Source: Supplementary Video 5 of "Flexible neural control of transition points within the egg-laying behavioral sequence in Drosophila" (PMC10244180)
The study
The authors score the actions of egg-laying female Drosophila melanogaster and image or manipulate sensory and motor neurons of the abdomen. PU neurons are sensory neurons with cell bodies flanking the posterior uterus; their axons run in the abdominal nerve trunk.

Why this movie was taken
To record PU activity in one mounted, dissected female (ventral side up; PU-1>GCaMP6f; tdTomato) in two 30-s clips, before and after egg expulsion, each introduced by a text card. a, ΔF/F0 of GCaMP6f (calcium) in four PU axons, two right and two left; dashed line, current time. b, normalized distance from T6 (sixth tergite) to ovipositor (blue) and, when shown, to the egg's posterior tip (magenta). c, two-photon coronal section of the nerve trunk: GCaMP6f green, tdTomato red (anatomical marker); outlines match trace colours; V ventral, D dorsal. d, infrared side view of the posterior abdomen with the same distance lines and a clock in seconds. Imaging 10 Hz; no scale bar.

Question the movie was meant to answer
How does PU calcium relate, if at all, to movements of the ovipositor and egg, and does it differ between the clips?

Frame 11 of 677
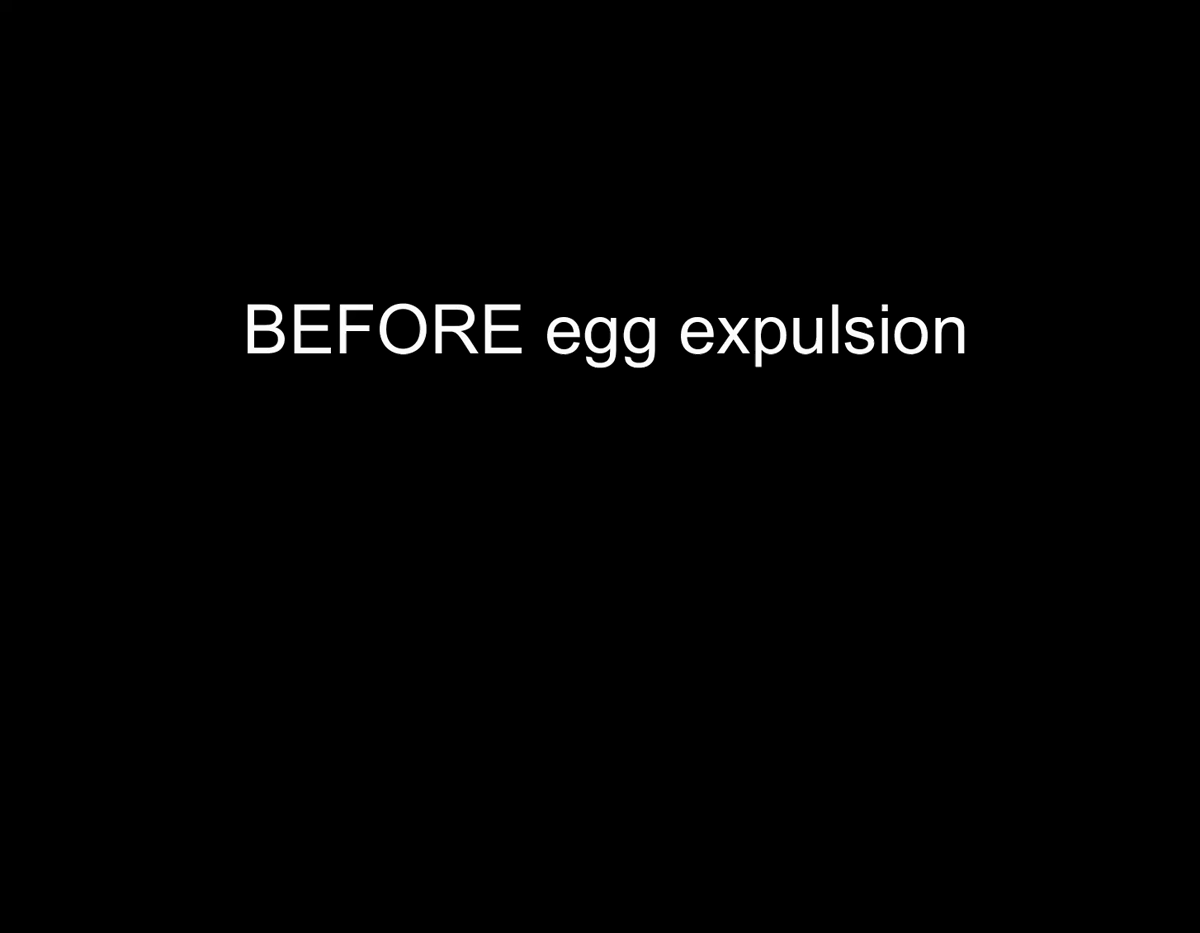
A Drosophila female moves a mature egg from the ovary through the oviduct into the uterus, a muscular chamber that holds it for fertilization until muscle contractions push it out through the ovipositor. To time that push, the nervous system probably needs to know whether an egg is present and where it lies. PU neurons are well placed to report this: their cell bodies flank the posterior uterus, and their axons run up the abdominal nerve trunk toward the ventral nerve cord. If stretch or pressure of the uterine wall excites them, calcium should rise in their axons when the egg is driven backward, and GCaMP6f would brighten within a fraction of a second but fade more slowly than the spikes stop. tdTomato, insensitive to calcium, helps separate true activity from axons shifting as the abdomen moves. The alternative is that PU neurons follow ovipositor or body-wall movement itself, which should then excite them with or without an egg; comparing the two clips tests this.

For now, the title card says only that the first clip precedes expulsion, so the egg should still be inside the female, presumably in the uterus. No axon, egg or ovipositor is visible yet, so PU activity at this stage remains unknown.

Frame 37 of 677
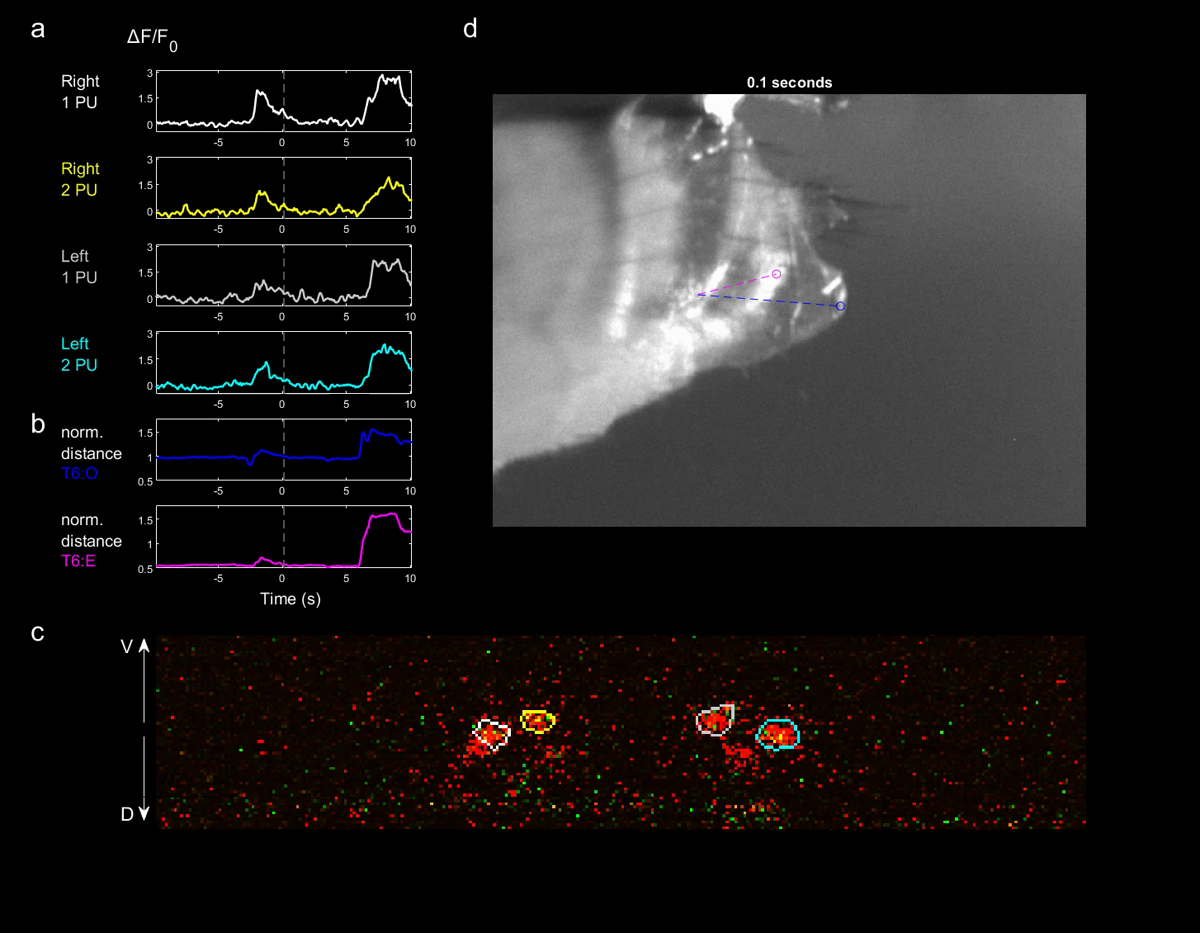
The female is between pushes, with the egg held inside and its posterior tip only about halfway from T6 to the ovipositor. Her PU neurons are nearly quiet: all four axons are visible by tdTomato but show little GCaMP6f, and Right 1 is still decaying. The traces show why: about 2.6 s earlier she drew the ovipositor in by about 15%, then extended it to about 10% beyond rest, the egg slid back a little (0.55 to 0.7), and calcium rose in all four axons, most in Right 1 (ΔF/F0 near 2). The rise began as the ovipositor re-extended: Right 1 had passed half its peak when the ovipositor was only back at its resting length and the egg tip had barely moved. As egg and ovipositor settled, calcium fell, probably prolonged by slow GCaMP6f decay.

The bilateral response suits a stretch or pressure signal from the posterior uterus, perhaps because the retraction pressed the tract against the egg. Egg displacement alone does not explain its onset, so the driver is unresolved. The plots also run ahead of the clock: near 6 s a far larger excursion of both coincides with larger, longer calcium rises, suggesting a graded response.

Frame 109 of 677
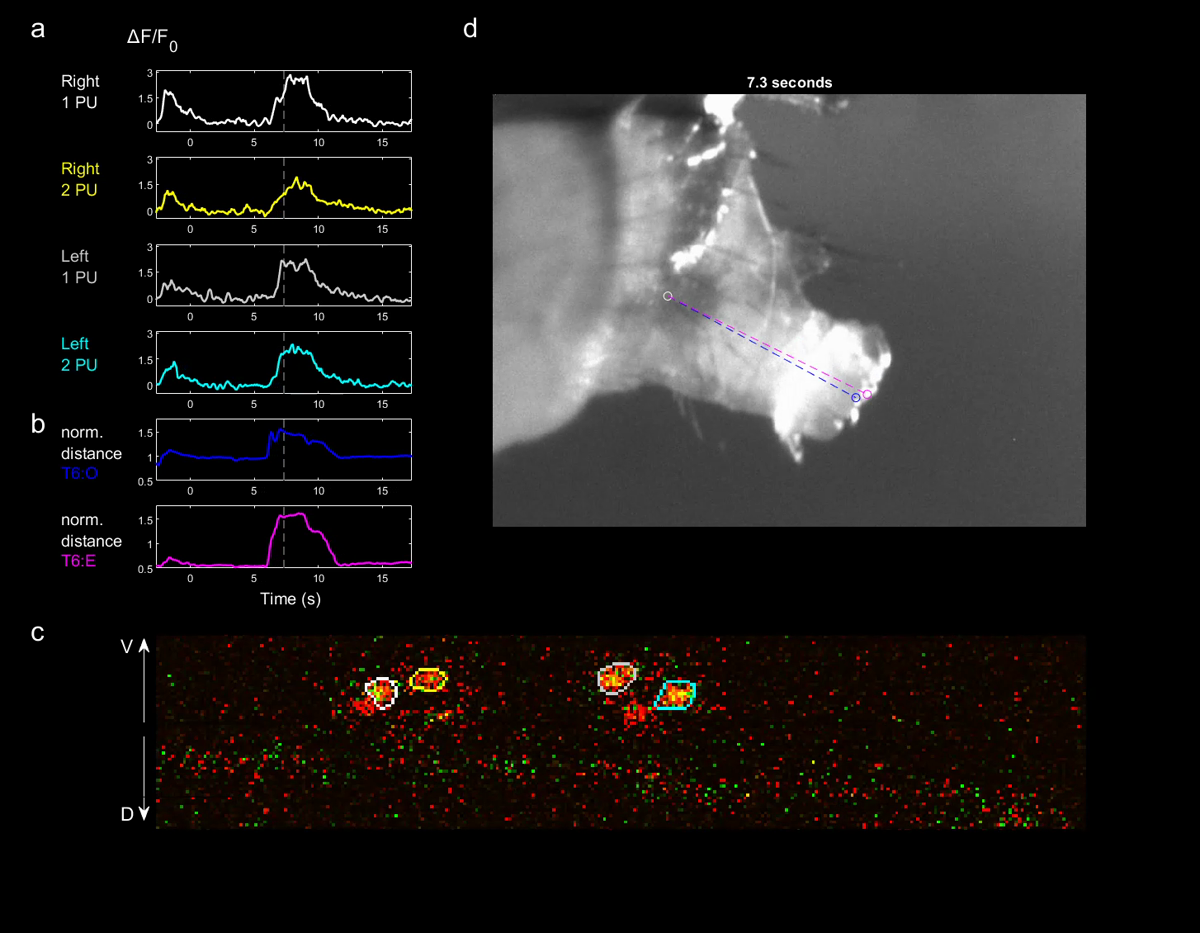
The female is now pushing hard: she has extended her ovipositor and driven the egg to its opening, where the egg tip reaches about 1.55 of the normalized distance, just past the ovipositor marker at about 1.5. Muscle contraction probably powers this, but the muscles are not visible.

The PU neurons stayed near baseline through about 5 s of stillness, so an egg resting in the uterus does not strongly excite them. At 6.1 s the ovipositor was already near full extension and the egg only partway out, yet the axons were still dim. By 7.3 s GCaMP6f has risen in all four. The axons shift together as the abdomen bends, but their GCaMP6f has risen against tdTomato, which argues for real activity.

This order fits a response to stretch as the egg is forced into the posterior uterus better than one to ovipositor extension alone, though GCaMP6f's delayed rise could also produce it. The plotted future shows the egg returning inside within about 4 s, so this push fails.

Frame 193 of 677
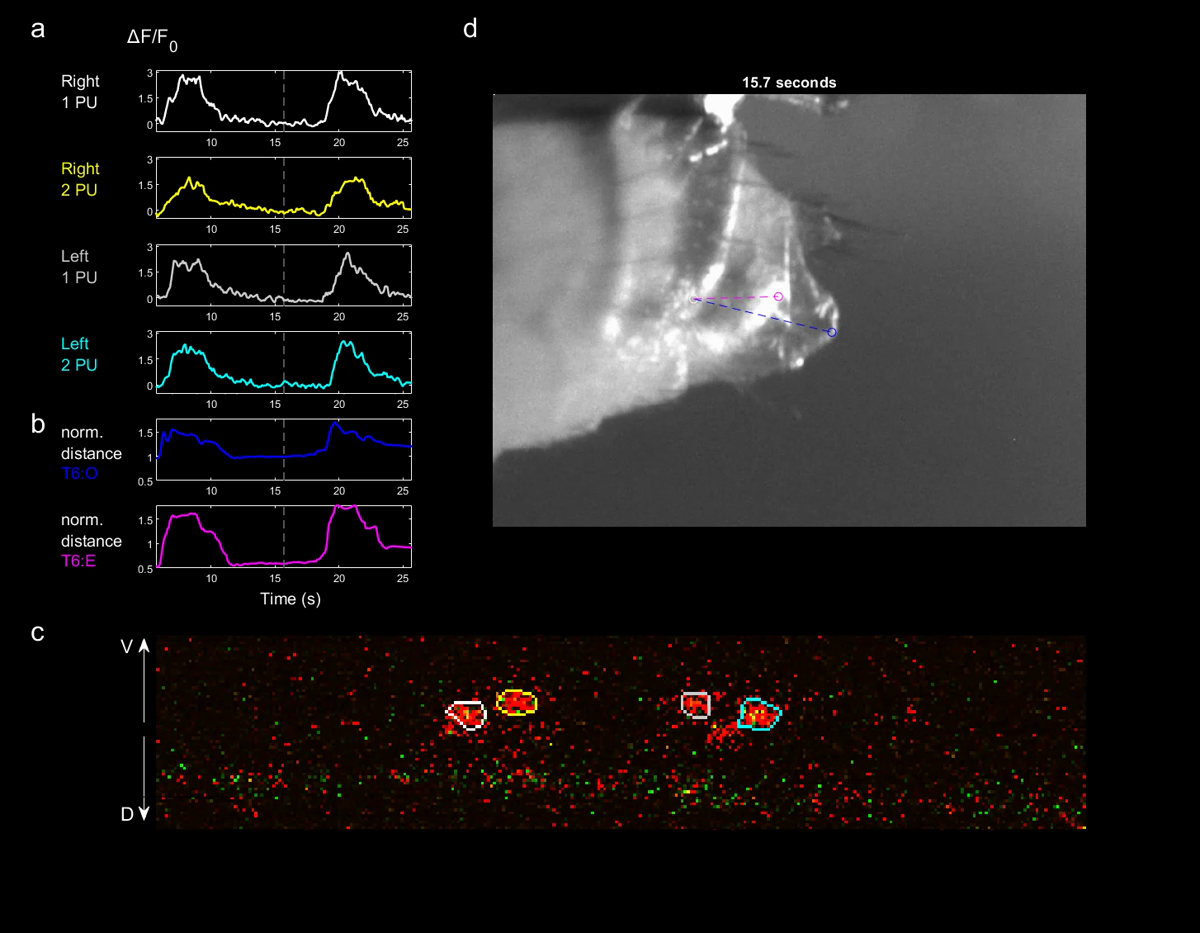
The female has lost this push: her egg has slipped back from the ovipositor opening into the abdomen, and she has rested for about 4 s with its tip near 0.55 to 0.6. She held the egg at about 1.6 until roughly 9 s, then let it back to about 1.25 near 10 s and fully inside by 11.5 s, as the ovipositor returned to 1.0. Muscle relaxation and elastic recoil of the stretched wall probably drew it back, though neither is visible.

PU calcium stayed high while the egg was held out, even as the ovipositor eased from about 1.55 to 1.45, and fell in all four axons once the egg began to retreat. The long plateau favours egg-driven stretch over ovipositor extension, but the fall does not separate them, because the ovipositor shortened abruptly at the same moment. The plateau also suggests that the neurons adapt little over 2 s. The axons keep their tdTomato but have lost most GCaMP6f signal, so the fall is real; its slow tail may combine sensor decay with residual firing.

The renewed quiet confirms that a resting egg barely excites them. The plots show another large push near 19 s.

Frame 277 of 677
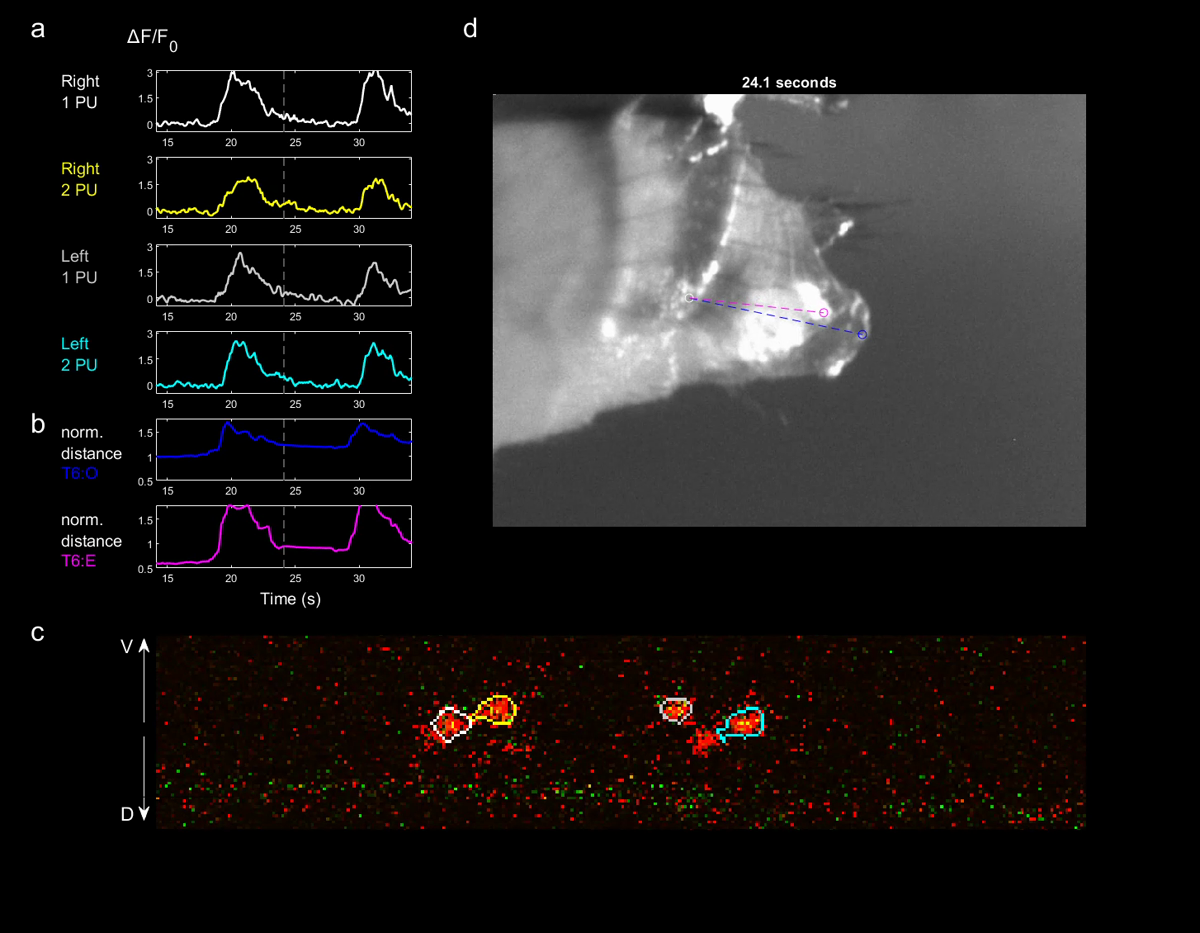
The female has made a second, stronger push and lost it, but this time her egg has not gone all the way back. Over more than a second she eased the ovipositor outward from about 1.0 to 1.15 and the egg tip crept along, from 0.6 to nearly 0.8, while the PU axons stayed near baseline. Near 19 s she drove the egg rapidly out past the ovipositor marker, and GCaMP6f rose in all four axons. The egg then retreated in steps, and now rests at about 0.93 with the ovipositor near 1.2, as calcium fades to a small residue.

Slow movement is therefore a weak stimulus even when the egg itself creeps outward, whereas forcing the egg out rapidly is a strong one. The creep moved the egg at least as far as the small early shift that raised Right 1 to near 2, so speed or pressure probably matters more than displacement. Right 1 and Left 1 began falling from their peaks while the egg was still well out and the ovipositor was shortening, so my remark about little adaptation was too general; easing contraction could explain this too. The plots show calcium near zero over the next 4 s at this farther resting position. PU activity thus does not simply follow egg position; it probably requires high stretch or active pressure.

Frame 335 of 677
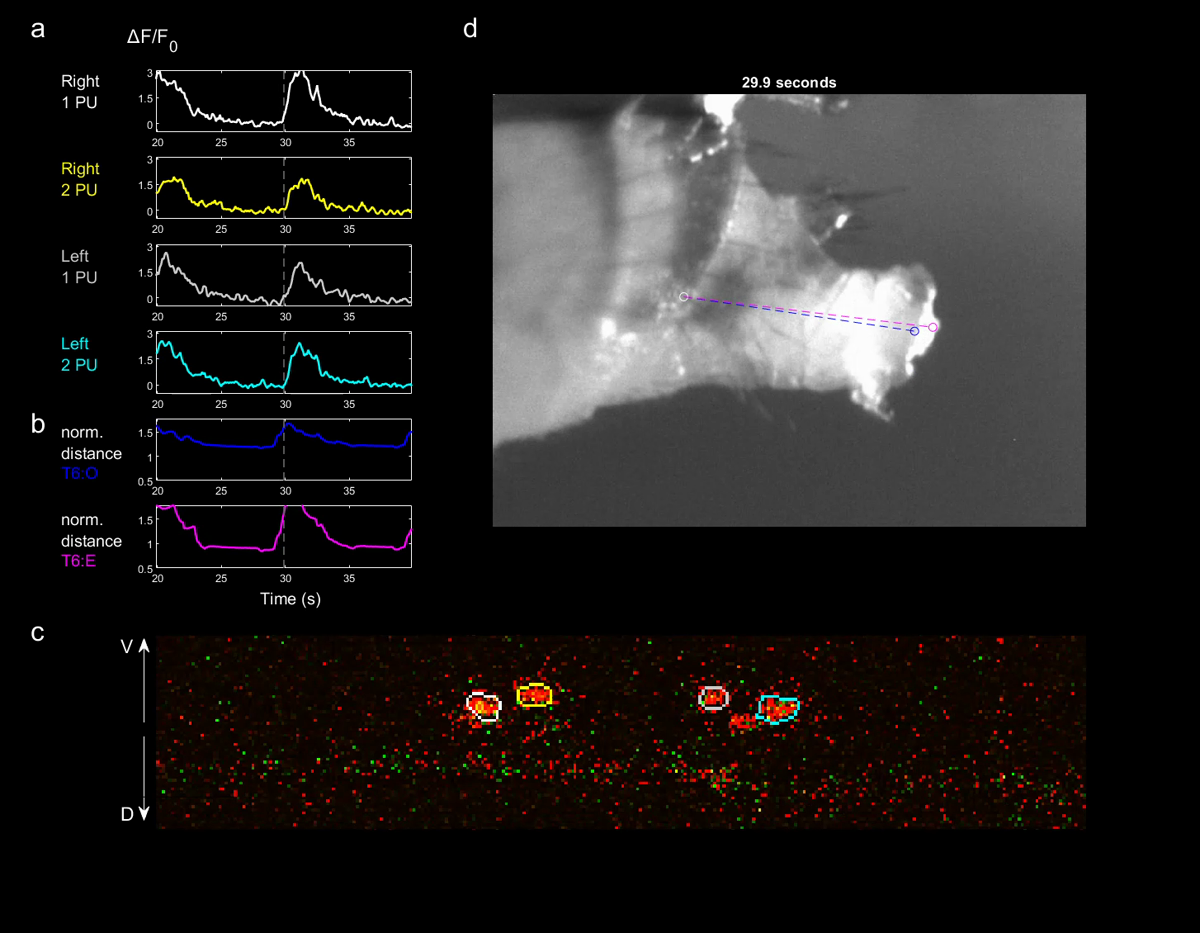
The female has begun a third strong push after about 5 s of rest. During that rest her egg stayed near 0.9 and the ovipositor near 1.2, and the last GCaMP6f residue faded to baseline in all four PU axons. This confirms that an egg held still, even this far back, barely excites them.

Between 28.9 and 29.9 s she drove the egg tip just past the ovipositor marker as the ovipositor extended to about 1.6. The axons have shifted together, but GCaMP6f is only starting to rise, and the traces peak about 1 s later. Calcium thus follows the movement, as expected if PU neurons sense its mechanical result and do not trigger the push. The lag probably combines the sensor's rise time with a high stretch threshold and sustained firing while the egg is held out.

Egg and ovipositor moved almost together here, so this push cannot separate their effects; the clip without an egg should. The plotted future shows the egg retreating again, so this attempt also fails.

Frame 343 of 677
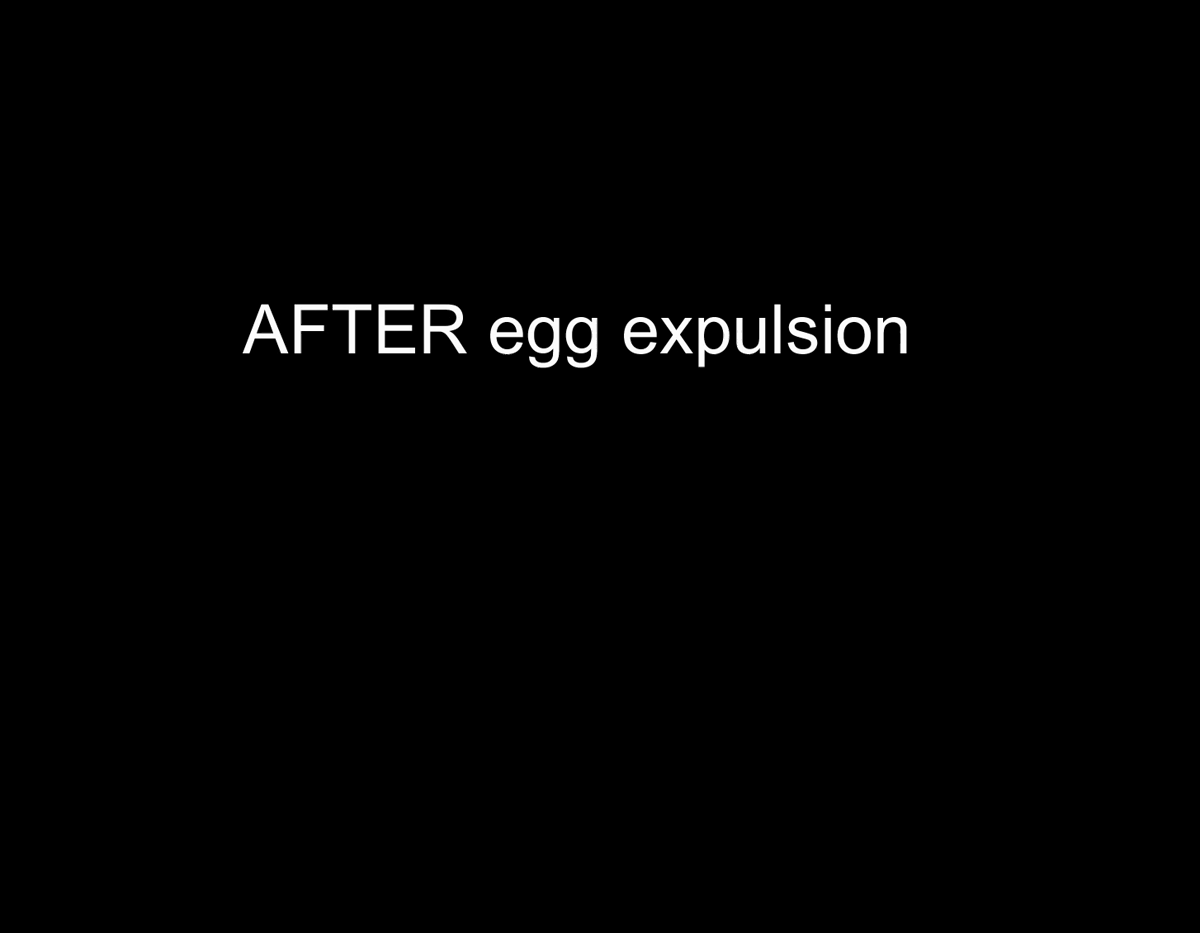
By the second clip the female has laid her egg, according to the title card, but the expulsion itself falls in the gap and was not shown. The first clip stopped with the egg tip at the ovipositor opening. Its plots ran on to show that push failing, calcium decaying in all four PU axons, and another push starting near 39.5 s, so she needed at least one more attempt.

Without an egg distending it, the posterior uterus should stretch less when she extends the ovipositor. If PU neurons sense egg-driven stretch, comparable extensions should now raise GCaMP6f little; if they sense ovipositor or body-wall movement, calcium should rise as before. Weak responses would be convincing only if the extensions are as large and the axons remain visible by tdTomato. My earlier expectation of a clean separation was too strong, because losing the egg also removes the load her muscles push against.

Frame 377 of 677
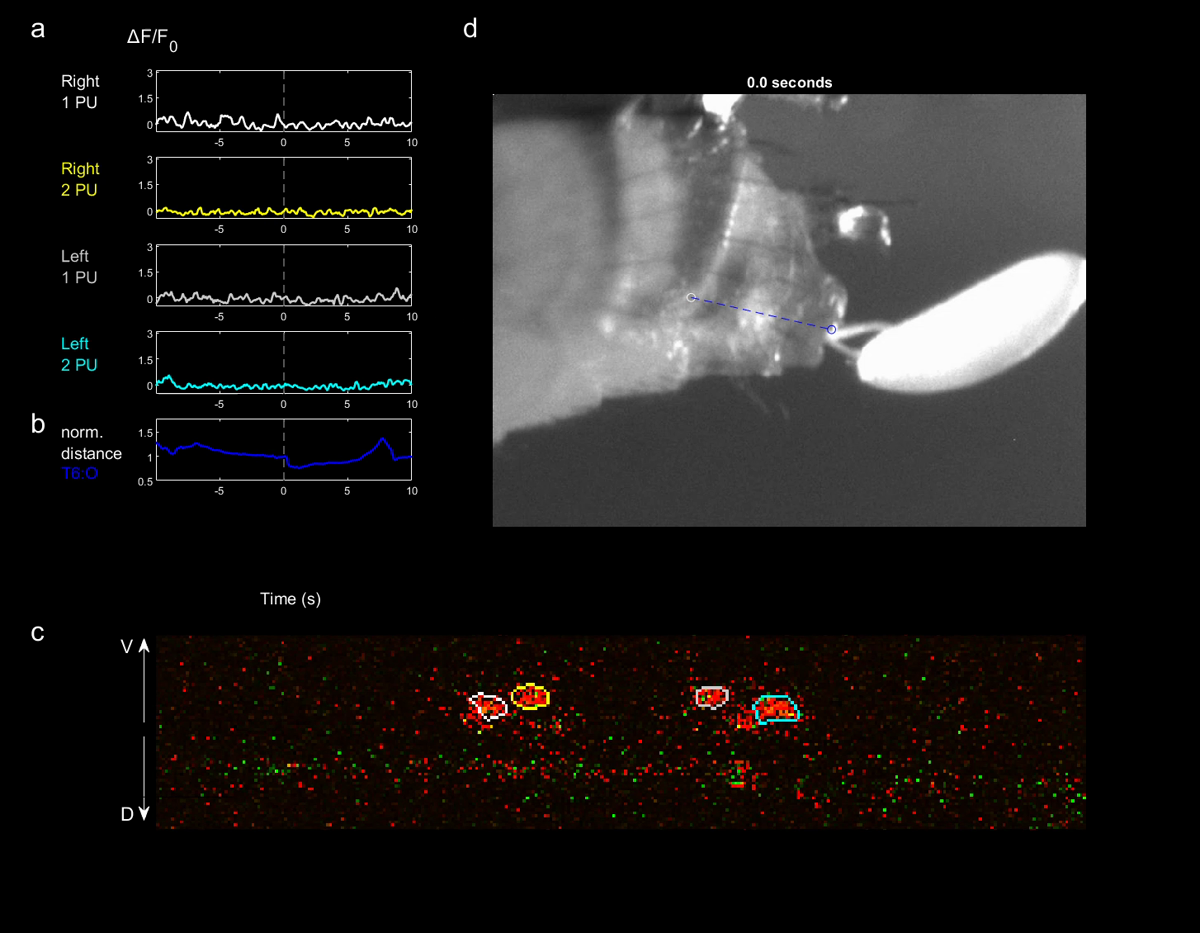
The female has fully expelled her egg, which still hangs at the ovipositor by its two dorsal appendages. Because these respiratory filaments sit at the egg's anterior end, it evidently came out posterior end first. With the uterus relieved of this egg, her PU neurons are quiet: all four axons keep their tdTomato, so the near absence of GCaMP6f reflects low calcium and not lost axons. Light contact of the appendages with the ovipositor evidently does not excite them much either.

She still moves the ovipositor. The plots, which span 10 s either side of now, show about 1.25 some 7 s earlier, a quick retraction to about 0.75 just ahead, and an extension to nearly 1.4 near 7.7 s. Calcium stays within small fluctuations throughout, whereas an extension of about 10% with the egg inside accompanied a Right 1 rise near 2. This favours egg-driven stretch or pressure over ovipositor movement alone, although these extensions do not yet match the 1.5 to 1.6 of the strong pushes.

